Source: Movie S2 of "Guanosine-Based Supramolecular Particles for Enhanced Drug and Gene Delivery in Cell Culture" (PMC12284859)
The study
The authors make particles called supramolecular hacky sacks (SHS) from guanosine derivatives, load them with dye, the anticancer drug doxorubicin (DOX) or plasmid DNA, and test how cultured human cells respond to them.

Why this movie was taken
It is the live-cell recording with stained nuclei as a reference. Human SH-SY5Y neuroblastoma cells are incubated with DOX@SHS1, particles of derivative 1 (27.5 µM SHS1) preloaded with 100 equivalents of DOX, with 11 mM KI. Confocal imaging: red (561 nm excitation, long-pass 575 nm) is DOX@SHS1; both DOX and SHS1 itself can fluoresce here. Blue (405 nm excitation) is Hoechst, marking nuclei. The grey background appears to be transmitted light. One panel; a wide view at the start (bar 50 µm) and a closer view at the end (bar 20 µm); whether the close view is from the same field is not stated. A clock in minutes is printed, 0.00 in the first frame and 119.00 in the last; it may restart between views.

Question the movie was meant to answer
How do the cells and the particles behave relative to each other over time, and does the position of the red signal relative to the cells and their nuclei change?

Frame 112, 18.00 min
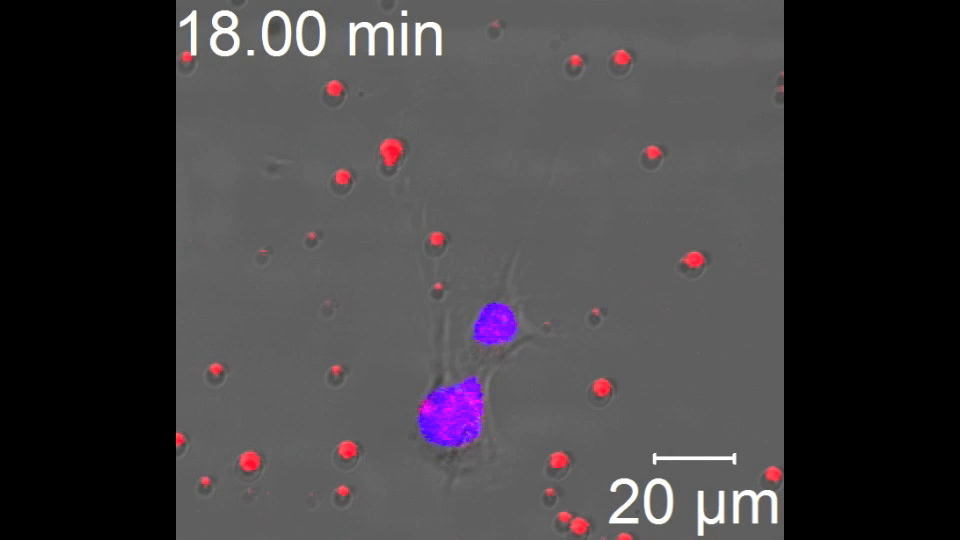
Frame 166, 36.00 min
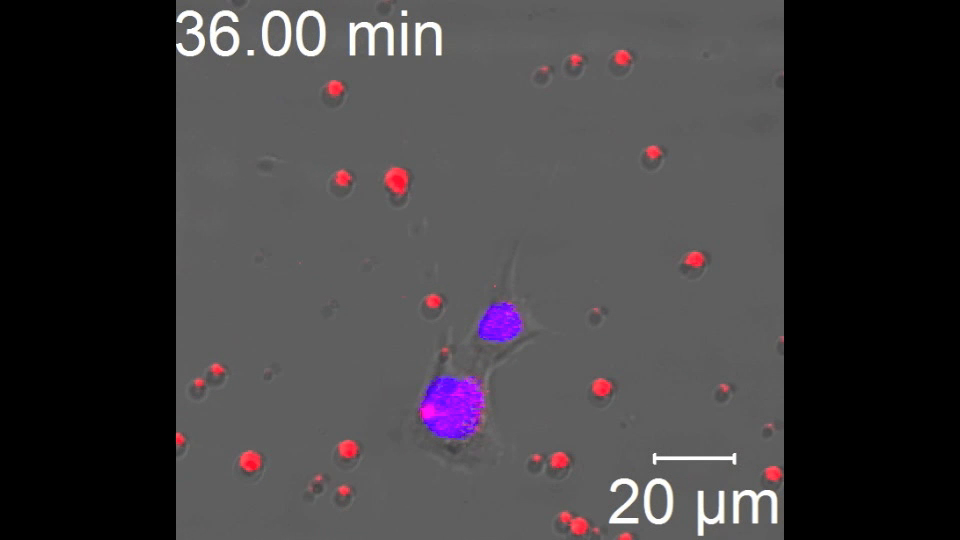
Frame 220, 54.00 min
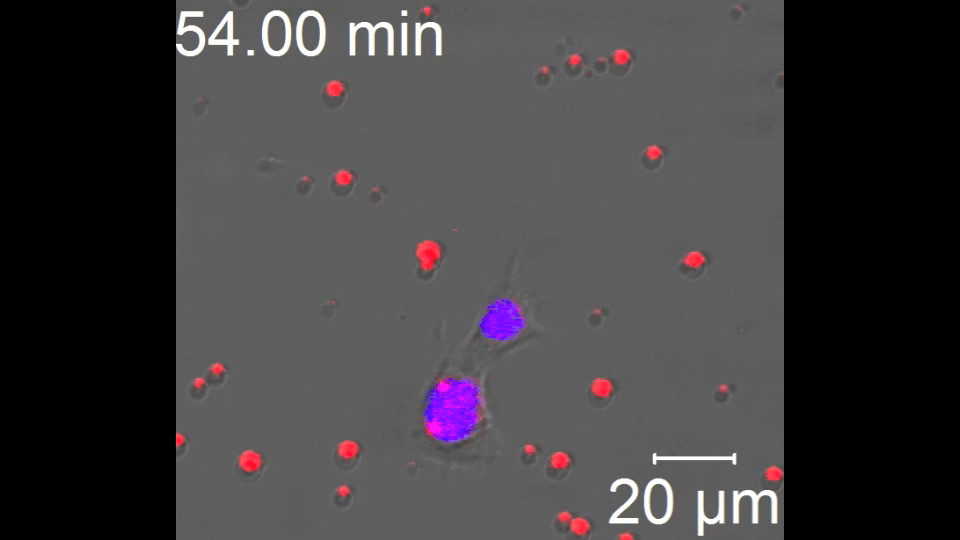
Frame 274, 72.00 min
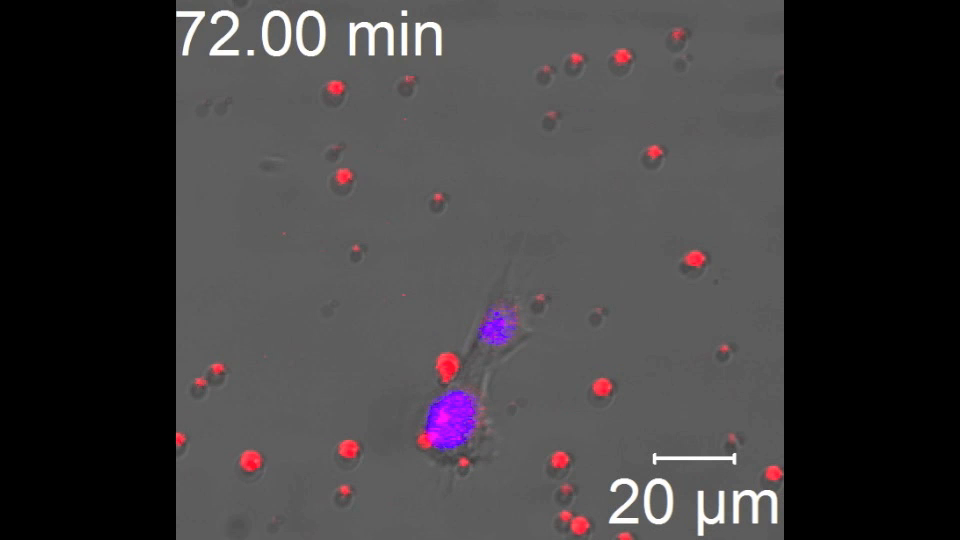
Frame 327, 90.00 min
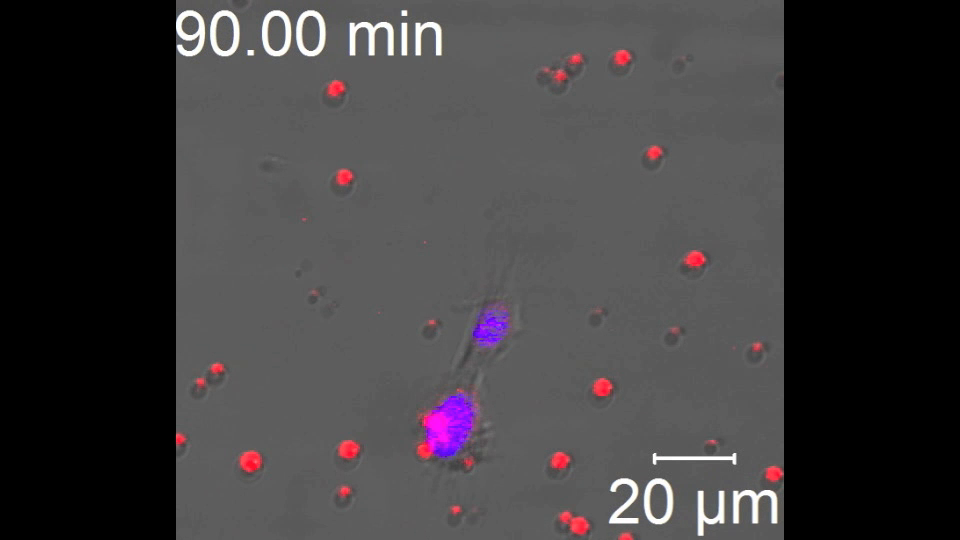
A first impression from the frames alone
The cell hauls a two-particle cluster tens of micrometres to its nucleus while a similar free neighbour stays put. Seen: the cluster starts far from the cell, moves inward at up to about 1.5–2 µm/min and reaches the nuclear edge near 75 min. A free particle next to its starting point does not move. Known: in HeLa cells, retrograde actin flow carries surface-bound virus along protrusions at about 2 µm/min (cited in note 6). Inference: the cell recruits distant material through a process or tether, so for this cell uptake need not depend on chance settling onto the cell body. The background does not mention active long-range collection.

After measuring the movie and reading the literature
A retracting cell arm reels in distant particles
One neuroblastoma cell brought three drug-particle objects in along a long thin arm over about an hour, the farthest travelling about 55 micrometres, while nearby particles off the arm stayed where they were.

First, what is not tested: whether the cell recruits the particles. The movie has no actin or membrane label, no inhibitor, no inert particles, and none of the 7 cells or cell groups in the field offers a long particle-free process for comparison. Movie S1 shows no long haul.

The observation itself holds. A two-particle cluster begins about 68 um from the nucleus of the larger cell, waits about ten minutes, then moves in with growing speed, from 0.3-0.4 to about 1.6 um/min, and reaches the nuclear edge at about 75 min after some 55 um. Its free neighbour moves 1.2 um in two hours; 11 of 11 reference particles off the process stay put, and floaters show no net flow. The nucleus shifts by only about 3 um, so the particle comes to the cell.

Enhanced transmitted light shows a thin process from cell to cluster at the start. Two more particles on it arrive first, at about 39 and 47 min, with faint unlabelled beads moving alongside: 3 of 3 particle objects on this process come in. The gaps between them grow, cluster to medium particle from 24 to 37 um, about 2% per minute, while a fixed control pair does not change. This fits a process pulled from the cell end against a load. It fits poorly with published virus transport, where all particles on one protrusion share a speed. Two measurements qualify it: the small particle pauses and later falls out of the simple speed order, and the process cannot be followed by eye after 20-30 min. Surface carriage, alone or mixed, remains possible at about 25%.

One other cell in the field brings a particle in by 34 um on a visibly shortening process, making 2 of 2 long particle-bearing processes. At the end that process projects past its particle, so some movement along it is possible.

The recruitment idea is therefore only partly supported. Contact with a process decides which particles move; the still neighbour is probably just stuck to the glass. Particles may be passengers on a retraction with another cause, doxorubicin or light included.

The paper already marks this event: arrow D in Fig. S19 is this cluster, and the text states actin-driven uptake through protrusions. Figs 3, 4 and S17-S20 give no distances, speeds or stretching. With virus and microdiamond work known, this is a longer-range case of a known kind; the stretching string, in one process, is the part not found in print.

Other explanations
1. Particles carried on the surface of a persisting process by actin flow, as with HPV-16: about 25%, alone or mixed with retraction. For: speed near 2 um/min, a pause in one particle, process beyond the particle in the second cell. Against: several speeds on one process at one time, whereas PMC2518865 reports one speed per protrusion; unlabelled beads move too, though they could be surface cargo.
2. Drift, flow or convection: <2%. Fixed particles move 1.2 um or less and floaters have no mean drift.
3. Cell migration to the cluster: <2%. The nucleus moves about 3 um.
Separate question, the trigger: retraction set off by DOX, light, Hoechst or ordinary motility rather than by particles. Not testable here. Short processes on other cells remain visible to the end (e.g. cell 3), so a field-wide collapse is not obvious, but they are not matched controls.
The neighbour being stuck to the glass is likely and fits every version; it shows that contact with the process matters, not that the cell selects.

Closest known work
Nearest: PMC2518865 (passages opened): HPV-16 carried inward along filopodia and retraction fibres of HeLa cells at 2.2 +/- 0.8 um/min, stopped by blebbistatin. Same: inward carriage along protrusions at similar speed. Differs: 55 nm virus, one speed per protrusion, surface flow.
PMC10937934 (passages opened): cells find microdiamonds on the dish with protrusions, then take them up by lamellipodia. Same: micrometre-scale particles probed by cultured cells. Differs: the cell extends to the particle; no tracked long haul in the passages read.
PMC12284859 (source, opened): same event marked, protrusion uptake stated, not measured.
Abstracts only: PMC3791455 (macrophage filopodia hook bacteria), PMC6689027 (force on filopodia tips), PMC5544698 (bulk forward movement of neurite material).
Left as new: in one process, three particle objects carried over up to 55 um with growing gaps.

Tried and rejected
Drift, flow and cell migration. Repeated or spliced images: each held about 3 frames, otherwise one continuous 120-image series. Constant-length winding-in and distal-fast shortening: against growing gaps. One fixed speed-versus-position curve: only approximate. Particle-free process control: looked for in all 7 cells or groups, none long enough. Bead tracks are from a ridge follower and weaker than particle tracks. Nuclear area by threshold falls from 4137 to about 2230 px; not used, as stain fading is not separated. Papers on nanoparticle or exosome surfing on filopodia were searched for; none retrieved.

